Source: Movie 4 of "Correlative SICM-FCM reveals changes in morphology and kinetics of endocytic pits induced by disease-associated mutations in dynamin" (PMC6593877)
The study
The authors combine scanning ion conductance microscopy (SICM), in which a glass nanopipette maps the height of a living cell's surface without touching it, with fluorescence confocal microscopy at the pipette tip. They use it to ask how dynamin 2 mutations linked to centronuclear myopathy affect clathrin-coated pits, in Cos-7 cells and in patient skin fibroblasts.

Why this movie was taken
It is the healthy control for the patient fibroblasts. A live skin fibroblast from a healthy person was transfected with GFP-tagged clathrin light chain. Left panel: surface topography in grey, darker is lower and lighter is higher, so a pit in the membrane would look like a dark spot. Right panel: clathrin-GFP fluorescence (green) at the upper membrane, recorded together with the topography over the same area. Imaging was at about 28 °C. Frame interval, total time and scale are not given in the frames; the file has 39 frames, about 11 of them distinct.

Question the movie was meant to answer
How do the membrane surface and the clathrin signal change over time at the same place in a healthy cell?

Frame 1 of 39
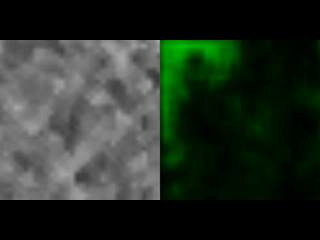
The dorsal membrane of this healthy fibroblast is where clathrin-mediated endocytosis can be followed from both sides of the bilayer: the pipette maps its outer contour, while clathrin light chain-GFP reports the coat on its cytoplasmic face. In other work, adaptors recruit clathrin triskelia, the coat assembles as the membrane bends into a pit, and dynamin 2 constricts and cuts the neck, after which the vesicle sheds its coat. A pit that completes this cycle should appear as a hollow coinciding with a clathrin spot, and both should later disappear. Here the cell sets the normal pattern against which patient fibroblasts with mutant dynamin 2 can be judged.

At this moment the surface is uneven, with low ridges and several depressions, some elongated or irregular rather than round. Clathrin is concentrated in a broad, connected area toward one corner, with only faint patches elsewhere. Most of the deeper hollows lie over clathrin-poor membrane, so they may be ordinary surface folds or clathrin-independent invaginations. The broad signal is too diffuse to be one pit; it is probably crowded coats, or clathrin on endosomes or Golgi membranes blurred in from below. No hollow can yet be called a clathrin-coated pit; its history will have to decide.

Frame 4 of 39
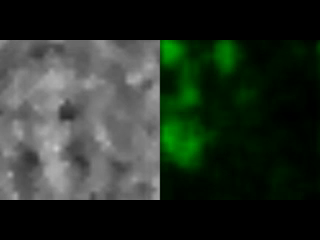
The clathrin pool has reorganised rather than simply faded: the connected area has broken into several patches, with a new, broad one where there was mostly weak signal. This favours the earlier idea of many clathrin structures crowded together. Some patches probably reflect coats assembling and disassembling, others endosomes moving beneath the membrane. Width alone does not exclude a single pit: in the patient-cell movies of this study, isolated clathrin spots are about as wide as the new patch, probably because light blurs a small coat.

The cell surface has remodelled as well. Most earlier hollows are gone or unrecognisable, and a compact, roundish hollow has opened near the centre, yet almost no clathrin lies at that spot. It may be a clathrin-independent invagination, or a pit whose coat is too faint to detect. A better candidate is the hollow at the lower edge of the new patch: a shallow depression was already nearby, and it has deepened while clathrin around it has roughly doubled. Recruitment to a forming pit could explain this, but so could chance overlap or shift of the cell between scans.

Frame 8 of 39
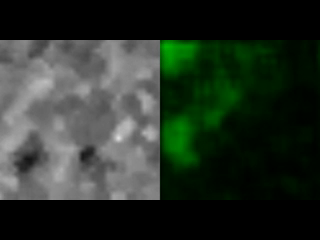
The candidate pit has survived and deepened: the hollow under the lower clathrin patch is in nearly the same place but darker, and clathrin still covers part of it, though the patch has narrowed. Coat-driven bending could produce this, but the hollow is broad and irregular and may be a surface fold that happens to lie beside a clathrin-rich area. Its stability makes a shift of the whole cell a less likely explanation for the overlap.

A neighbouring shallow hollow has also become deeper and more compact without detectable clathrin, so this membrane can deepen with little or no visible coat. The central hollow has closed, and weak clathrin now lies near its former site. That order is the reverse of a normal coated pit, arguing against it having been one.

Elsewhere clathrin turns over unevenly. The corner patch persists, while the separate patch beside it has disappeared, probably through uncoating or movement out of the focal plane.

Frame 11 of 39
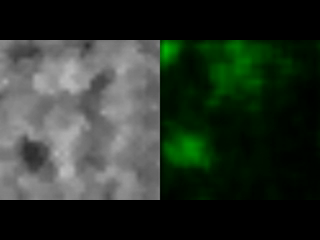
The candidate pit now looks more like a genuine coated pit. Its hollow has rounded into a compact depression, and the lower clathrin patch has shortened and now overlaps almost all of it, with the brightest part close to the hollow. This weakens the earlier idea of an irregular fold lying beside a clathrin-rich area. Clathrin probably consolidated around a curved membrane site: the brightest clathrin moved down onto the hollow while the hollow itself barely moved, so sideways drift of the cell alone does not explain the better match. The hollow is still open and coated, so there is no sign of scission or uncoating.

The neighbouring hollow without detectable clathrin has nearly flattened, consistent with a transient surface deformation or a clathrin-independent invagination.

Elsewhere, the corner patch has shrunk and the weak central clathrin has given way to a patchy network nearer the upper edge, probably through coat turnover or endosome movement. A new elongated hollow lies at that network's margin, but this partial overlap does not establish a coated pit.

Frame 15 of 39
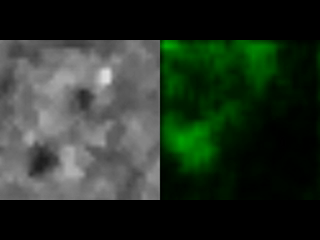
The candidate coated pit remains open, and clathrin is still accumulating around it rather than leaving. The hollow is broad and dark, while its clathrin patch has roughly doubled in area, mainly on the side away from the hollow's lower edge. The two still overlap substantially, but the brightest clathrin again lies beside and above the deepest membrane, as it did when the candidate first appeared. The patch may include neighbouring coats or an endosome. A fixed misalignment between the height map and the fluorescence is also possible, because other movies of this study show pits offset from their clathrin spots. Both signals moved sideways together, but the hollow sank lower while the clathrin core rose. Nothing yet suggests scission or uncoating.

Near the upper clathrin network, the elongated hollow has gone; a compact one lies close to its lower end, over only weak clathrin. A small, tall protrusion has risen at the former upper end, within reach of a denser clathrin patch. In other SICM work at 28 °C, small protrusions beside coated pits were frequent at closure and needed actin (cited in PMC5953504); that is possible here, but a single-scan height error is too.

The corner clathrin has shrunk while faint clathrin has spread beside it, suggesting redistribution.

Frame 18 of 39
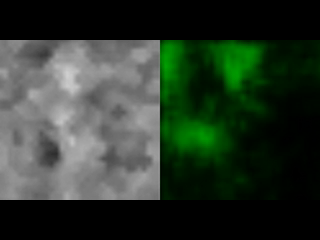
The candidate coated pit is still open, but it has narrowed while keeping a dark, deep centre. Its clathrin patch has also become shallower in extent, losing its lower part, so the pit's lower end now lies over weak signal. The hollow and the brightest clathrin again moved the same general way and remain side by side, which suggests a shared patch of cortex. Partial coat loss or early constriction is possible, but neither disappearance has happened, so scission cannot be inferred.

Clathrin at the upper edge has intensified and shifted toward the corner, opposite to the sideways movement of the candidate pit, so whole-cell drift cannot explain everything. Part of it now lies beneath raised membrane, fitting flat coats or endosomes better than an open pit. The compact hollow nearby has nearly flattened and the protrusion beside it is gone; with so little clathrin there, protrusion-driven closure of a coated pit remains unsupported.

New shallow depressions lie over clathrin-poor membrane, probably ordinary surface remodelling.

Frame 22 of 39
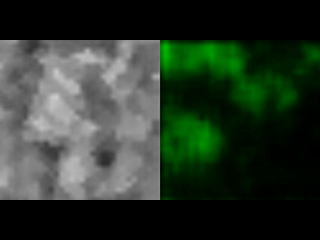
The candidate coated pit is becoming shallower while its clathrin stays. The dark, compact hollow has shrunk to a smaller, irregular depression with a faint groove below it, yet the clathrin patch has broadened and still covers the depression. In COS-7 cells followed by atomic force microscopy, a coated pit's clathrin spot remains for another 20 to 30 s after the opening closes (PMC5953504), so this may be early closure. Flattening of an unproductive pit, or a fold relaxing above a persistent clathrin pool, would look the same. Loss of the patch after full closure would favour internalisation.

A wide shallow depression nearby has given way to a round, deep hollow with almost no clathrin, another sign that a pit-like shape alone does not identify a coated pit.

Clathrin at the upper edge has spread into a band reaching the corner, and new patches have appeared beyond it. One overlaps a shallow trough, a possible site of coat assembly. Between the upper and lower pools, much of the cell surface has risen over clathrin-poor cytoplasm, probably through cortical actin remodelling.

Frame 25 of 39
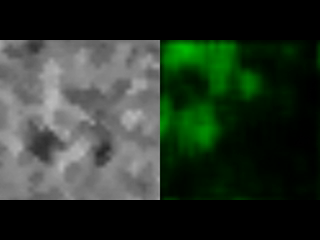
The candidate coated pit has not closed. Its hollow has reopened into a deep, broad depression, larger than before, so the shallowing in the last note was not the start of scission. Clathrin still covers its upper part, although the patch has shrunk and the lower end lies over weak signal. Coated pits in COS-7 cells can close and reopen, but their clathrin dims while they are shut (PMC5953504); here the patch stayed strong through the shallowing, so the opening probably only narrowed. A flexible patch of cortex, or a cluster of pits, remains a likely explanation.

The neighbouring hollow without detectable clathrin also persists, now elongated. The raised membrane between the clathrin pools has subsided to a narrow ridge, so local cortical relaxation could have helped expose or deepen the hollow.

Upper-edge clathrin has extended toward the lower pool, while one outlying patch has vanished and its neighbour has become compact, only partly overlapping the trough. The hollow near the upper corner, present in some form since frame 4, now lies under strong clathrin. That could make it another coated pit, but clathrin there has come and gone beneath a lasting depression.

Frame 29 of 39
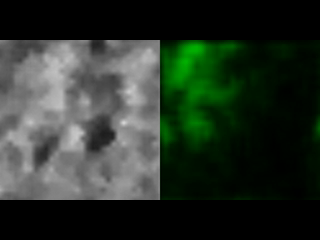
The candidate coated pit and its clathrin are parting while its opening persists. The hollow has narrowed into an oblique slot and shifted down; the lower clathrin patch has lost about half of its strong signal, and its brightest part has not followed. The deepest membrane therefore lies over weak clathrin. In a productive pit the opening should close before or with coat loss, so this fits a fold beside a moving clathrin pool better than scission.

The neighbouring hollow has become the largest and darkest depression, still without detectable clathrin. It and the candidate shifted in opposite directions, so cortical tension or clathrin-independent invagination is likelier than drift or coat-driven bending.

Near the trough, the compact clathrin patch has gone although the membrane there remains sunken: uncoating without visible closure, or departure of an endosome. The upper-corner hollow has not closed; it has become less sharp and spread into a wide depression, with clathrin still strong beneath much of it. That fits broad sinking of the cortex better than a pit sealing.

Clathrin now bridges the upper and lower pools, partly beneath raised membrane, again suggesting flat coats or endosomes.

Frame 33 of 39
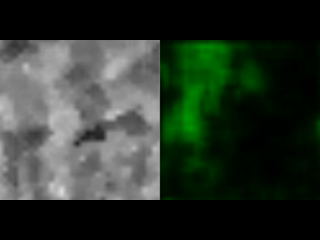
The candidate hollow again lies over strong clathrin just as it becomes shallower. The deep slot has given way to a broader, less dark depression higher up, with faint grooves below. Two changes restore the overlap: the hollow has shifted up toward the pool, and the bridge between the clathrin pools has consolidated into a strong column whose lower end reaches it. Where the slot was deepest, clathrin remains weak. The last note's coat loss was therefore at least partly a separation of membrane and pool, probably because the two move and exchange somewhat independently. Most of the column lies under fairly flat membrane, which fits flat coats or endosomes better than open pits.

The neighbouring hollow has broken into a narrow, deep cleft joined by a groove to a shallower basin, still without detectable clathrin. That shape suggests a cortical fold rather than a round coated pit.

A new clathrin patch partly overlaps the remnants of the trough, possibly fresh coat assembly or an arriving endosome. The upper-corner depression has contracted into a smaller, deeper hollow while clathrin beneath it has weakened. A hollow that stays open as its clathrin departs does not fit internalisation.

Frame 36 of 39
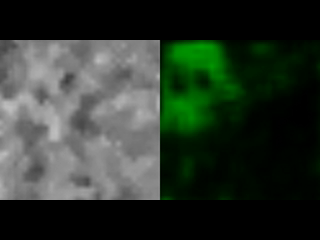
The candidate depression is now almost flat, its shallowest since clathrin first gathered there, and strong clathrin remains just above it. This fits pit closure ahead of uncoating, since clathrin can outlast the opening in other cells (PMC5953504), but the site has shallowed and reopened before, and the coat is not seen to leave.

The clathrin column has spread into a dense upper mass and a lower one joined by thinner strands around two clathrin-poor gaps. Neither gap lies under a deep hollow, so they are probably places where coats dispersed or an organelle excludes clathrin. Two small, compact hollows have appeared among or beside this clathrin, one over the signal between the masses and a deeper one at the upper mass's edge. Both are plausible early coated pits, but each is seen only now.

Below the candidate, a faint groove has become a compact, rounded hollow. Clathrin there has weakened as the membrane deepened, the opposite of coat recruitment, so a surface fold is likelier.

The clathrin-poor cleft and basin are gone, replaced by a shallower elongated hollow nearby, which supports a transient cortical fold. The patch near the trough has faded, through uncoating or departure.

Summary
In clathrin-mediated endocytosis, a coat assembles as the membrane bends, dynamin 2 cuts the neck, and the vesicle then uncoats. The movie follows the outer surface and clathrin of a healthy fibroblast together; its frame interval is unknown, so times are frame numbers. At frame 1, clathrin filled a broad corner area and most hollows lay over clathrin-poor membrane. By frame 4 the pool had split into patches, and a candidate coated pit deepened as clathrin gathered around it. It was deep at frame 8, compact and well covered by clathrin at 11, open through 18, shallower at 22 and deep again at 25. At 29 it parted from a weakened clathrin patch; at 33 they overlapped again as it shallowed, and at 36 it was almost flat beside strong clathrin. A clathrin-poor neighbouring hollow became the deepest at frame 29 and was gone by 36. Clathrin formed a column by 33, then two joined masses. Surface and clathrin both remodelled continually, probably through cortical tension, coat turnover and endosome movement.

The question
The movie answers this partly. The authors list it as nucleation, maturation and closure of a coated pit. The candidate's overall course fits that: clathrin and a deepening hollow at frame 4, an open pit from 8 to 29, and a nearly flat surface with clathrin remaining at 36. The evidence is incomplete. The site shallows and deepens on the way, its clathrin weakens at 29 while it is open, and the film ends before any clathrin loss after closure, so scission and pit lifetime cannot be judged. Overlap is also a weak test: in most frames the candidate sits below and to one side of its brightest clathrin by a similar distance, and other movies of this study show offsets too. Part of the mismatch may be misalignment between height map and fluorescence. With few distinct frames, a short cycle could fall between them, and clathrin patches may include endosomes.

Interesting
First, deep hollows repeatedly form without detectable clathrin (frames 8, 22 to 33). They could be cortical folds or clathrin-independent invaginations. The neighbour lies about three times farther from the lower clathrin patch than the candidate does, so the same offset would not explain both. I am fairly sure of the mismatch, unsure of the cause; labelling actin and caveolin, adding fluid-phase dye and inhibiting myosin could separate these.

Second, one clathrin-rich site shallows and deepens before nearly flattening (frames 8 to 36). It could be a reopening pit, a pit cluster or a soft cortical patch above endosomes. In COS-7 cells more than 10% of coated pits close and reopen, losing much clathrin while shut (PMC5953504); here clathrin stayed strong at the frame 22 shallowing, which suggests narrowing rather than closure. Confidence is moderate for recurrence, low for one continuous structure. Faster SICM with AP2 and dynamin 2 markers would test this.

Third, clathrin stays mostly in one part of the field, while hollows form throughout. A depression near the upper corner lasts from frame 4 to 33 as the clathrin beneath it strengthens and weakens. The pool could mark an endocytic zone or underlying Golgi and endosomes. I am confident of the uneven distribution, less so of its cause; TIRF of the adherent surface and organelle markers would help.

